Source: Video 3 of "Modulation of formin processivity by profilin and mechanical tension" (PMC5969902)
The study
The authors use purified proteins and single-filament microfluidics to measure how long the formins mDia1 and mDia2 stay bound to the barbed (growing) end of an actin filament, and test which biochemical and mechanical conditions affect this.

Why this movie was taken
It illustrates one of the experimental configurations. There are no cells. Mouse mDia1(FH1-FH2-DAD) is anchored to the coverslip by its C-terminus. Filaments were nucleated from these formins with rabbit muscle actin, 15% labelled with Alexa 488 (bright on the dark background), then supplied with 0.3 µM unlabelled actin at 50 mM KCl; no profilin is mentioned. Actin added from the unlabelled solution carries no dye, so only the labelled part of each filament reports its position. Solution flows from left to right at a minimal rate, keeping drag on the filaments below 0.1 pN. Single panel, epifluorescence, one image every 10 s; field 221 × 221 µm; no clock or scale bar printed. The file repeats frames (about 89 distinct images).

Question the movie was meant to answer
What happens over time to individual labelled filament segments whose barbed ends are held by anchored formins in unlabelled actin, under very low force?

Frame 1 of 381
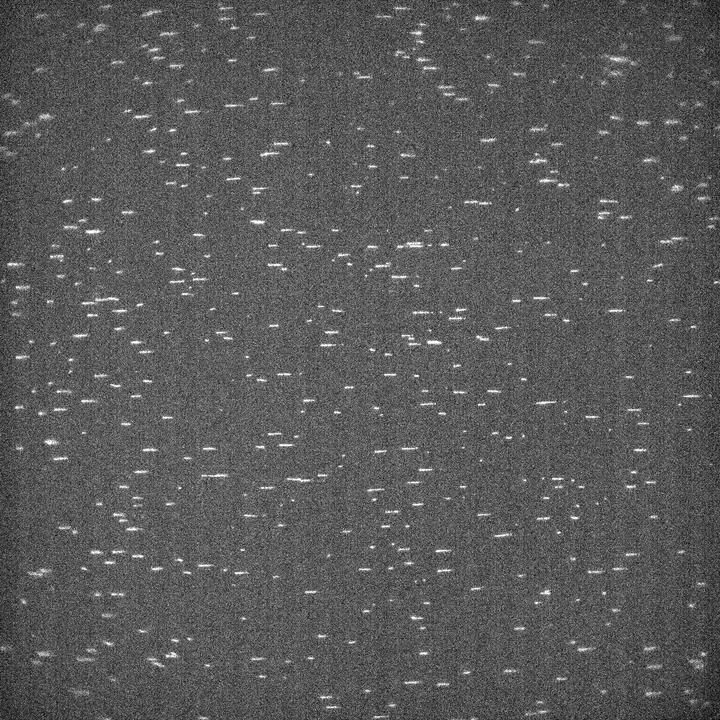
Each filament here is tethered by a single protein machine. The two FH2 domains of an mDia1 dimer encircle the barbed end, and the formin's C-terminus is fixed to the coverslip. The FH2 ring normally steps onto incoming subunits, so it stays bound while the filament elongates. FH1 mainly recruits profilin-actin, so without profilin growth should rely on actin monomers binding the barbed end directly. At 0.3 µM actin, probably only modestly above the barbed-end critical concentration, elongation should be slow.

Because new subunits enter at the anchored formin, unlabelled actin should push the older labelled segment downstream, pointed end leading. If the formin lets go, the filament should be carried away and its segment vanish. With drag below 0.1 pN, the experiment probes processivity with almost no pulling force, though anchor failure or filament breakage could also cause a loss.

At the start, several hundred formins appear to hold filaments: labelled segments are scattered across the surface, mostly a few micrometres long, with some near-point-like ones. Nearly all lie along the flow axis, so even this weak flow is enough to orient them. The unlabelled stretches are invisible, so one frame cannot show whether elongation has begun or confirm that every segment is formin-held.

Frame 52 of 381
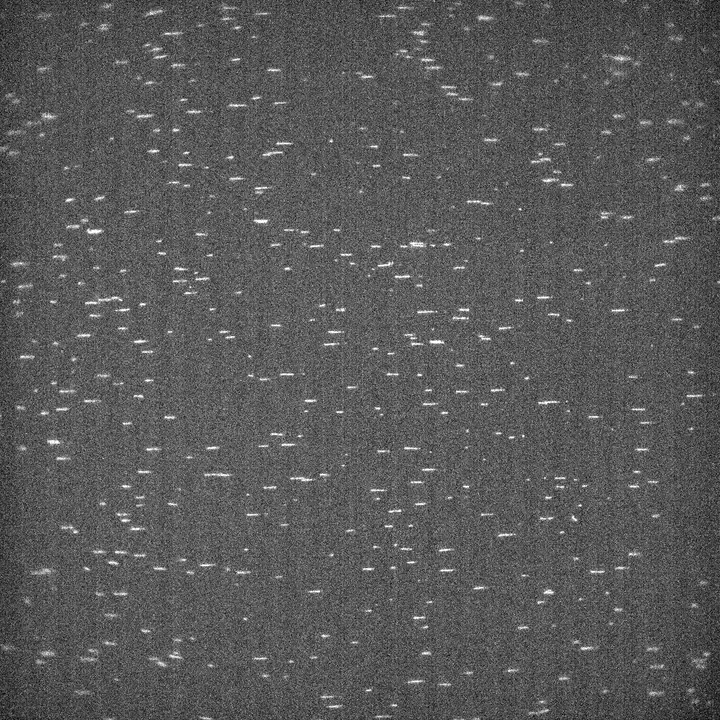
Most mDia1 dimers are still holding their filaments and appear to be elongating them slowly. Labelled segments have crept downstream, many by about 1 µm in roughly two minutes, while keeping about the same length. This fits unlabelled monomers adding at the anchored barbed end and pushing older actin away from the formin. The average is roughly 3 subunits per second, plausible for 0.3 µM actin without profilin. Some segments move clearly less than others, which argues against stage drift as the whole explanation, though a small shared drift could contribute. The slow ones may be stuck to the glass or held by less active formins.

A few filaments have been lost. One mid-field segment vanished abruptly between images, while its close downstream neighbour stayed. Sudden loss without prior shortening suggests release of the whole filament rather than depolymerization, probably by formin dissociation, although anchor failure or breakage would look the same. So far, losses are rare compared with the survivors.

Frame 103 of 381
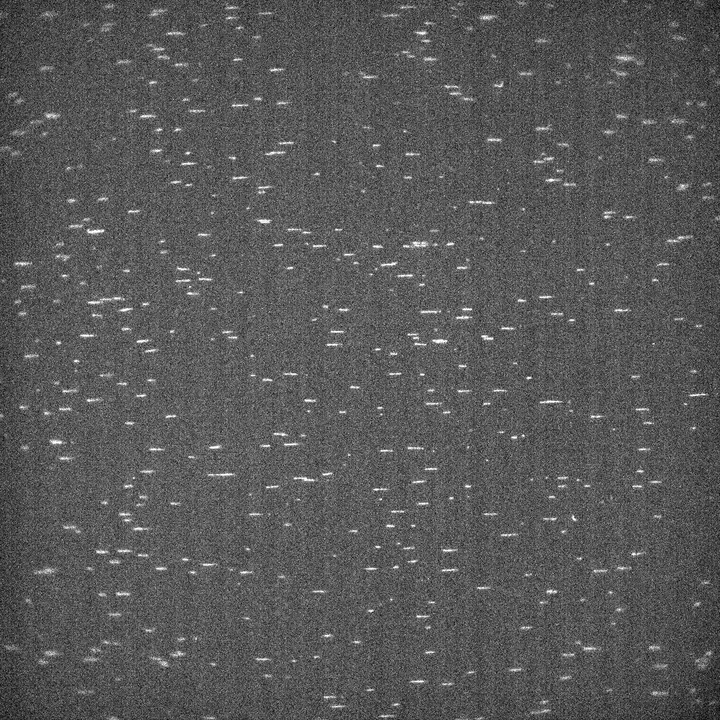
The mDia1 dimers keep elongating their filaments at about the same slow pace as before, with few letting go. Most labelled segments have shifted another 0.7–0.9 µm downstream in about two minutes, or about 2.5 subunits per second. Each FH2 ring would thus have accommodated about 300 new unlabelled subunits in this interval while remaining bound. The steady rate suggests a constant monomer supply.

A few filaments, including one in the central region and a curved one farther downstream, barely move while their neighbours advance. This strengthens the case for insertion at the barbed end over stage drift; these filaments are probably stuck to the glass.

Moving segments largely keep their length, so pointed-end loss is too slow to resolve here. About four more have disappeared, consistent with occasional formin dissociation, although anchor failure or breakage is still possible. The large surviving majority suggests that, at this low force, mDia1 usually stays bound for many minutes.

Near the end of the interval, one filament also arrived. A segment about 4 µm long appeared in the lower downstream part of the field, where there had been none, and held its place in the following image. It is probably a free filament from upstream whose barbed end was caught by an idle formin, though sticking to the glass would look the same so far.

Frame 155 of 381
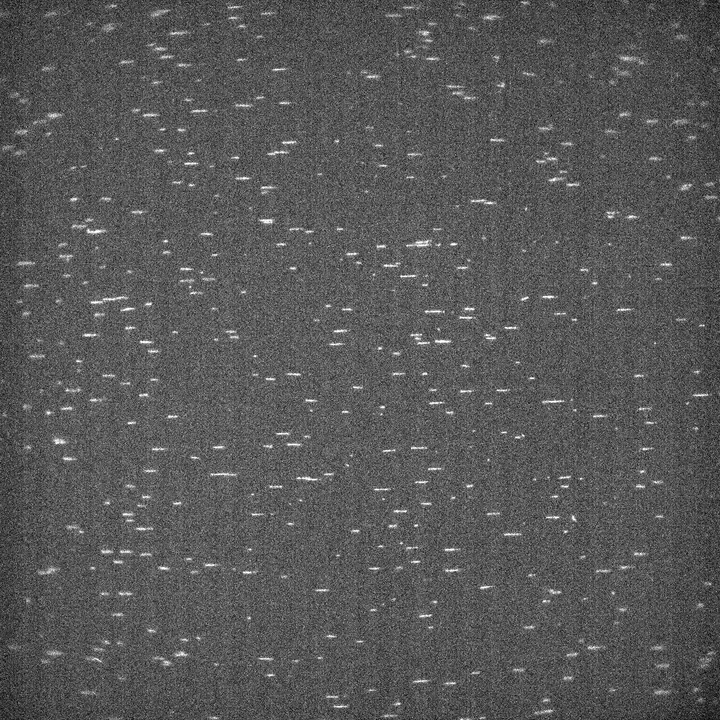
The mDia1 dimers are still inserting unlabelled actin at the anchored barbed ends, and most keep their hold. Most labelled segments moved another 0.7–1 µm downstream in about two minutes, or 2–3 subunits per second, with no clear slowing. After about six minutes, each of these filaments probably carries 2–3 µm of invisible new actin between its formin and its labelled segment. The curved filament and at least one other short one stayed put, so stage drift still cannot explain the advance.

A few more filaments were lost. One near the downstream edge kept its place beside a neighbour, then vanished abruptly while the neighbour remained. Detachment at the formin is more likely than depolymerization, though anchor failure or breakage of the dark stretch would look the same.

One short segment swung away from the flow axis and stayed tilted, yet crept forward. Its filament is probably touching the glass, where friction outweighs the weak drag.

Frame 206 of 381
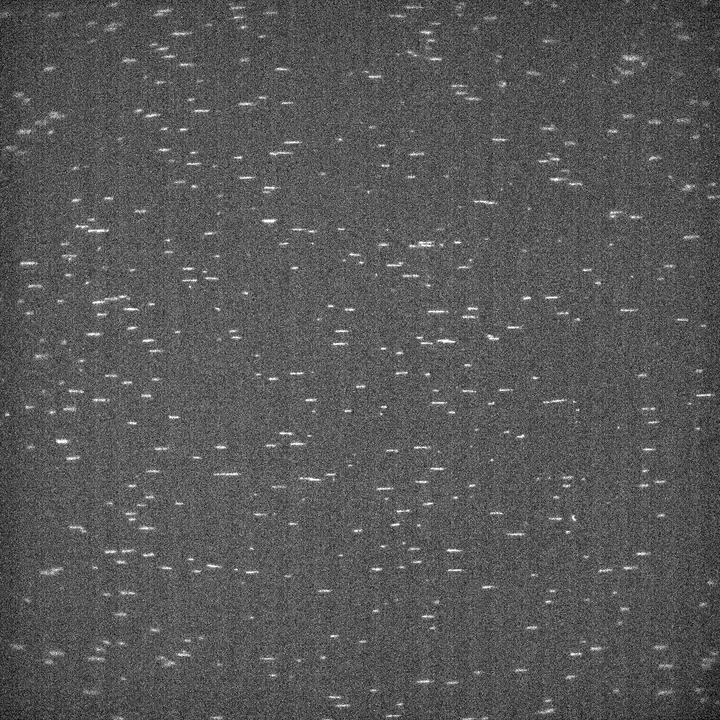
The mDia1 dimers go on elongating their filaments at an almost unchanged pace. Most labelled segments moved another 0.7–1 µm downstream in about two minutes, again 2–3 subunits per second, and kept their length. After roughly eight minutes, a typical moving filament has probably gained about 3–4 µm of dark actin. That means its FH2 ring has accommodated over a thousand subunits without losing the barbed end.

The curved filament and a short one near the centre still do not advance, so they remain probably stuck to the glass and serve as internal controls against drift.

Losses stay sparse. In the lower downstream half of the field, one segment disappeared early in the interval while a fainter neighbour stayed, and a few more went elsewhere. These scattered, abrupt losses are what one would expect if each formin dissociates independently and at random, although anchor failure or breakage of the dark stretch cannot be excluded. The large surviving majority continues to point to long-lived binding at low force.

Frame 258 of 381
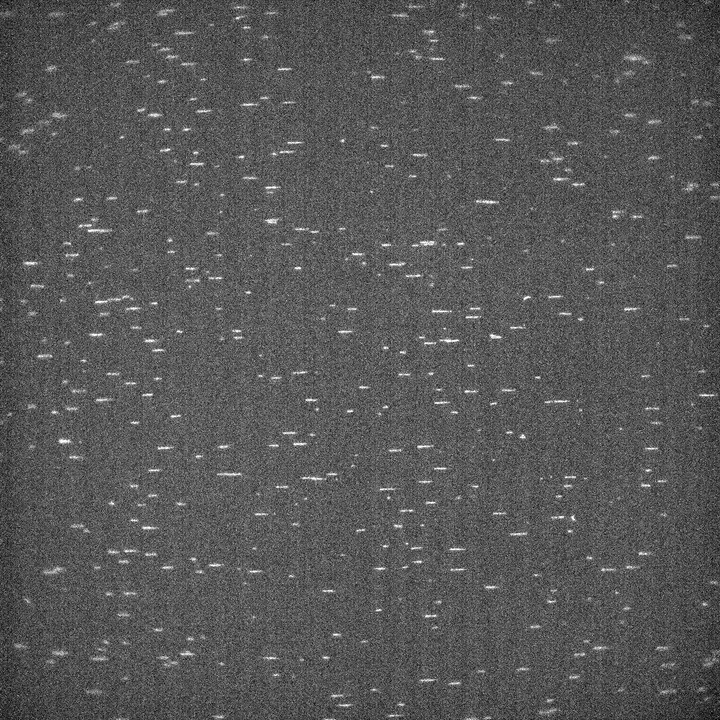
The mDia1 dimers continue to insert dark actin at the anchored barbed ends, with no sign of tiring. Most labelled segments moved another 0.7–1 µm downstream in about two minutes, still 2–3 subunits per second, and kept their length. After about ten minutes, a typical moving filament has probably gained 4–5 µm, or some 1,500 subunits or more, on the same formin. The curved filament and the short central one remain in place.

A clear loss occurred near the centre: of two filaments lying side by side, one vanished between successive images midway through the interval, while its partner kept advancing. The lost segment was bright and full-length just beforehand, which argues against bleaching or gradual depolymerization and favours formin dissociation, although anchor failure or breakage would look the same.

Drag on each formin should rise slightly as its filament lengthens, yet losses show no obvious surge. This fits dissociation as a rare, random event at such low force.

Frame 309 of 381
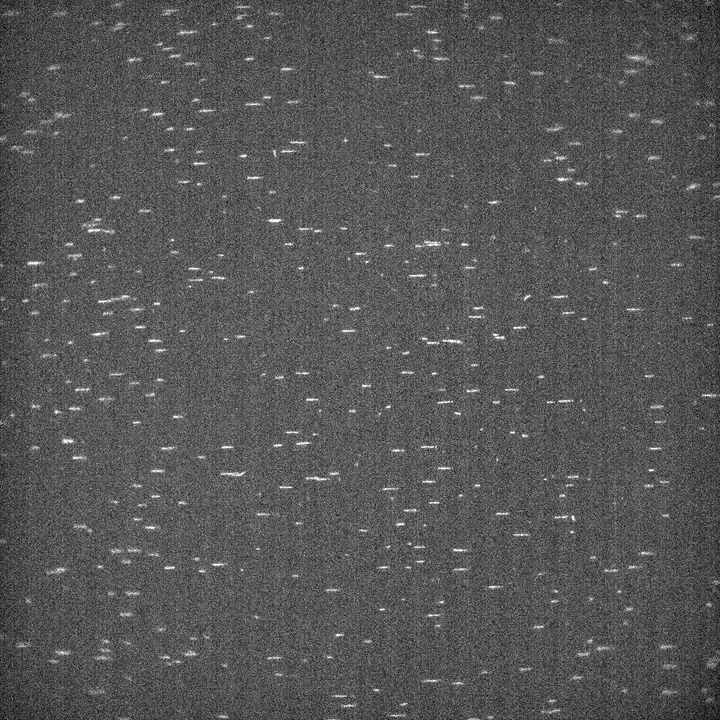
The mDia1 dimers keep inserting dark actin at the barbed ends at an unchanged pace, but more of them now lose their filaments. Most labelled segments advanced another 0.8–1 µm in about two minutes, while the curved filament stayed put. After roughly twelve minutes, a typical surviving formin has probably processed about 5 µm of new actin, around 1,900 subunits.

About a dozen or more filaments disappeared, roughly twice as many as in any of the preceding two-minute intervals except the first. They went at staggered times and in scattered places. One of a close pair left of centre went early, and a long, bright segment near the centre went late while its neighbours stayed. Two filaments that had overlapped drew apart, then one vanished and the other remained. All of these were still clearly visible shortly before disappearing. The staggering argues against a single flow disturbance. The higher rate could mean that longer filaments pull harder on their formins or offer more dark actin to break, but the counts are small, and anchor failure remains possible.

One short segment, upstream of centre, swung across the flow early on and stayed there. Its filament probably caught on the glass; if formin-driven growth continued behind that point, the dark stretch would buckle and could turn the segment, but the buckle itself is invisible.

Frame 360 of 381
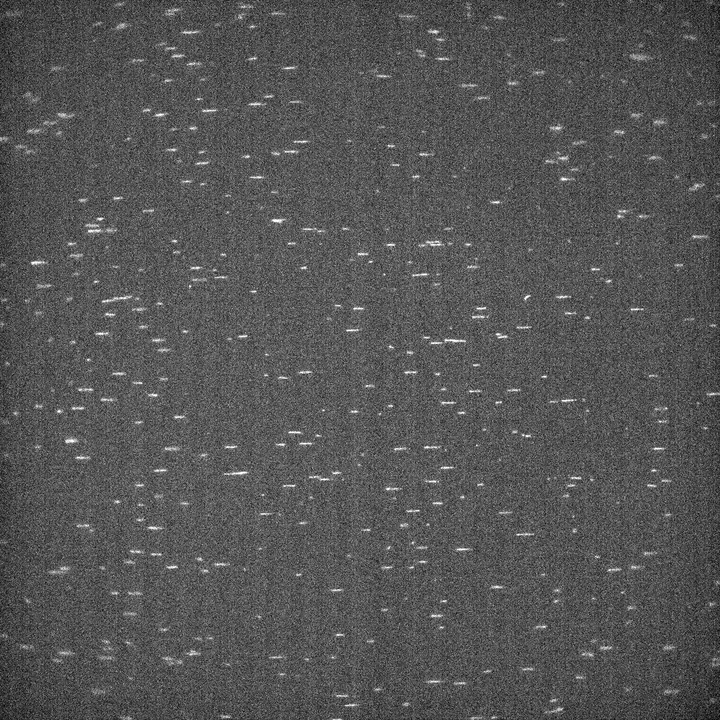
The mDia1 dimers are still threading dark actin in at the barbed ends at a steady pace, while losses stay at the recent higher level. Most labelled segments moved another 0.8–1 µm downstream without shortening. After about fourteen minutes, a typical surviving formin has probably added about 6 µm of unlabelled actin, more than 2,000 subunits.

The short filament that had swung across the flow, upstream of centre, now lies along it again. It probably came free of the glass while still held, so such snags can be reversible.

About 15 filaments disappeared. One bright segment left of centre kept advancing until late in the interval, then vanished while its neighbours stayed. The curved filament, which had stayed in place in the lower downstream half throughout, also disappeared, in the same image interval as the labelled actin lying end-on against its upstream side. That neighbouring actin had been advancing towards it until they met, so the two were probably touching or entangled, and the release of one may have carried off the other. Such a pair may not be two independent formin dissociations. For the scattered losses elsewhere, formin dissociation is still the likeliest cause, though anchor failure or breakage of the dark stretch would look the same.

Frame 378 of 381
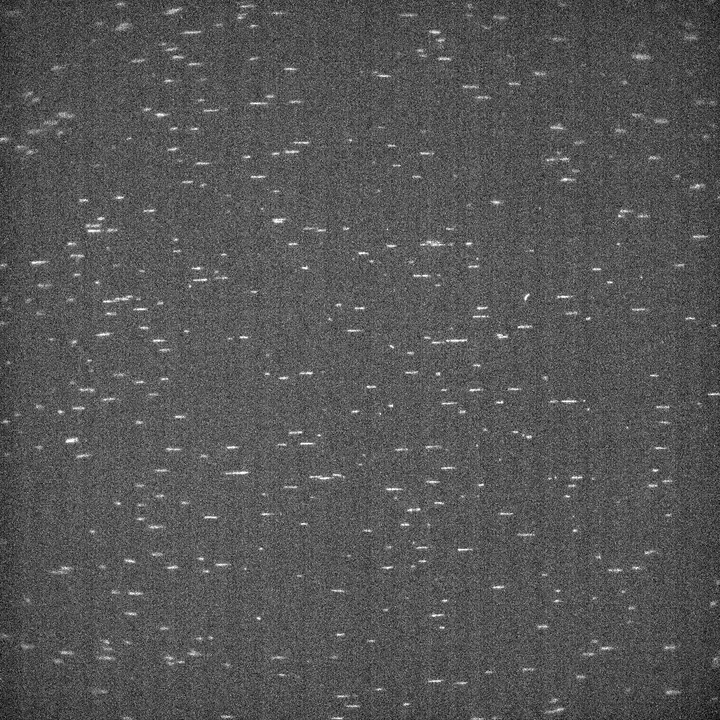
Most mDia1 dimers end the recording, after nearly 15 minutes, still bound to and elongating their filaments. In the last 40 seconds or so, many labelled segments crept roughly another 0.3 µm downstream without shortening. That is close to the resolution limit but fits the earlier pace. The tilted segment right of centre stays in place, probably still snagged on the glass.

Three filaments were lost in the upstream half, at different times. Two disappeared while filaments close beside them remained. The third briefly arched and lay along the flow again, so it was flexible and still held, then vanished within one image interval. In that same image, a segment of similar length appeared some 40 µm downstream, where there had been none. It could be the released filament carried away intact, as formin dissociation predicts, or simply another filament passing through; one image cannot settle this, and anchor failure or breakage remains possible.

Overall, binding at this low force typically lasts many minutes, ending in scattered, abrupt losses. Roughly 60 of some 470 labelled segments have disappeared since the start.

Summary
Each anchored mDia1 dimer encircles a filament's barbed end with its FH2 ring and stays there as actin monomers add. New unlabelled actin therefore enters at the formin and pushes the older labelled segment downstream. Weak flow mainly keeps filaments aligned.

Typical segments advanced about 1.7 µm by 4 min (frame 103), 3.4 µm by 8 min (frame 206), 5.1 µm by 12 min (frame 309) and 6.3 µm by 14.7 min (frame 378). That is about 2.6 subunits per second, or some 2,300 subunits in all, with no slowing and almost no shortening. A few segments that stuck to the glass then moved less than about 0.2 µm along the flow for the rest of the movie, so shared drift explains little of the advance.

Losses were abrupt, scattered and staggered. About 60 of some 470 segments disappeared, so most filaments remained at the end. Losses became more frequent late: about half fell in the last 5 minutes. One filament appeared in the lower downstream field at about 4 min, stayed, and then advanced somewhat faster than most. It was probably a free filament caught by an idle formin.

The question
Labelled segments move steadily downstream at roughly constant length, because dark actin is inserted at the anchored barbed ends. Individual segments then vanish at different times, most likely as formins release them. In one close central pair, both segments advance through frames 1, 103 and 206, but only one remains in frame 309 and it keeps advancing to frame 378. More than 85% of filaments survive nearly 15 minutes, so binding at this low force probably lasts on the order of an hour or more on average, an extrapolation well beyond the movie. Earlier in vitro work put formin dwell times at approximately tens of minutes [PMC4660058].

The movie answers the descriptive question clearly, but the mechanism only partly. Anchor failure or breakage of the dark stretch would look like dissociation. In a similar assay that also used capping protein, formins whose filaments had detached could nucleate new ones, so there the anchors had held [PMC4660058]; that test is not made here. One condition cannot show what sets processivity.

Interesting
1. Unequal growth rates. Most segments advanced between about 4 and 7.5 µm; one lower-field segment advanced about 8–9 µm while another advanced about 4 µm. Formins may differ in FH2 gating or activity, or the glass may add friction. The difference is fairly certain, the cause is not. Vary surface passivation, and compare with free barbed ends.

2. Snagging with bending. A segment right of centre tilted off the flow axis at about 4.5 min, stopped after advancing about 3 µm by frame 206, and stayed tilted or curved to the end. The curved filament farther downstream swung off the axis within the first minute, never advanced, and vanished at about 13 min together with labelled actin that had grown up against it. Continued growth behind a stuck point could compress and bend such filaments. If so, some formins feel compression despite negligible drag. Confidence is moderate, because the growing stretch is invisible. Use two-colour actin to see it and compare detachment of snagged and free filaments.

3. More frequent losses as filaments lengthen. Two-minute intervals lost about 4–9 segments during the first 10 minutes and about 12–16 afterwards, although fewer were left to lose. Drag grows with length, so the formin may let go more readily, or a longer dark stretch may be likelier to break or entangle; light damage or ageing of the surface could do the same. The rise is fairly certain, though counts are small and a few losses may not be independent; the cause is open. Fit survival curves at several actin concentrations and flow rates, and image formin and new actin in separate colours to separate release from anchor failure and breakage.

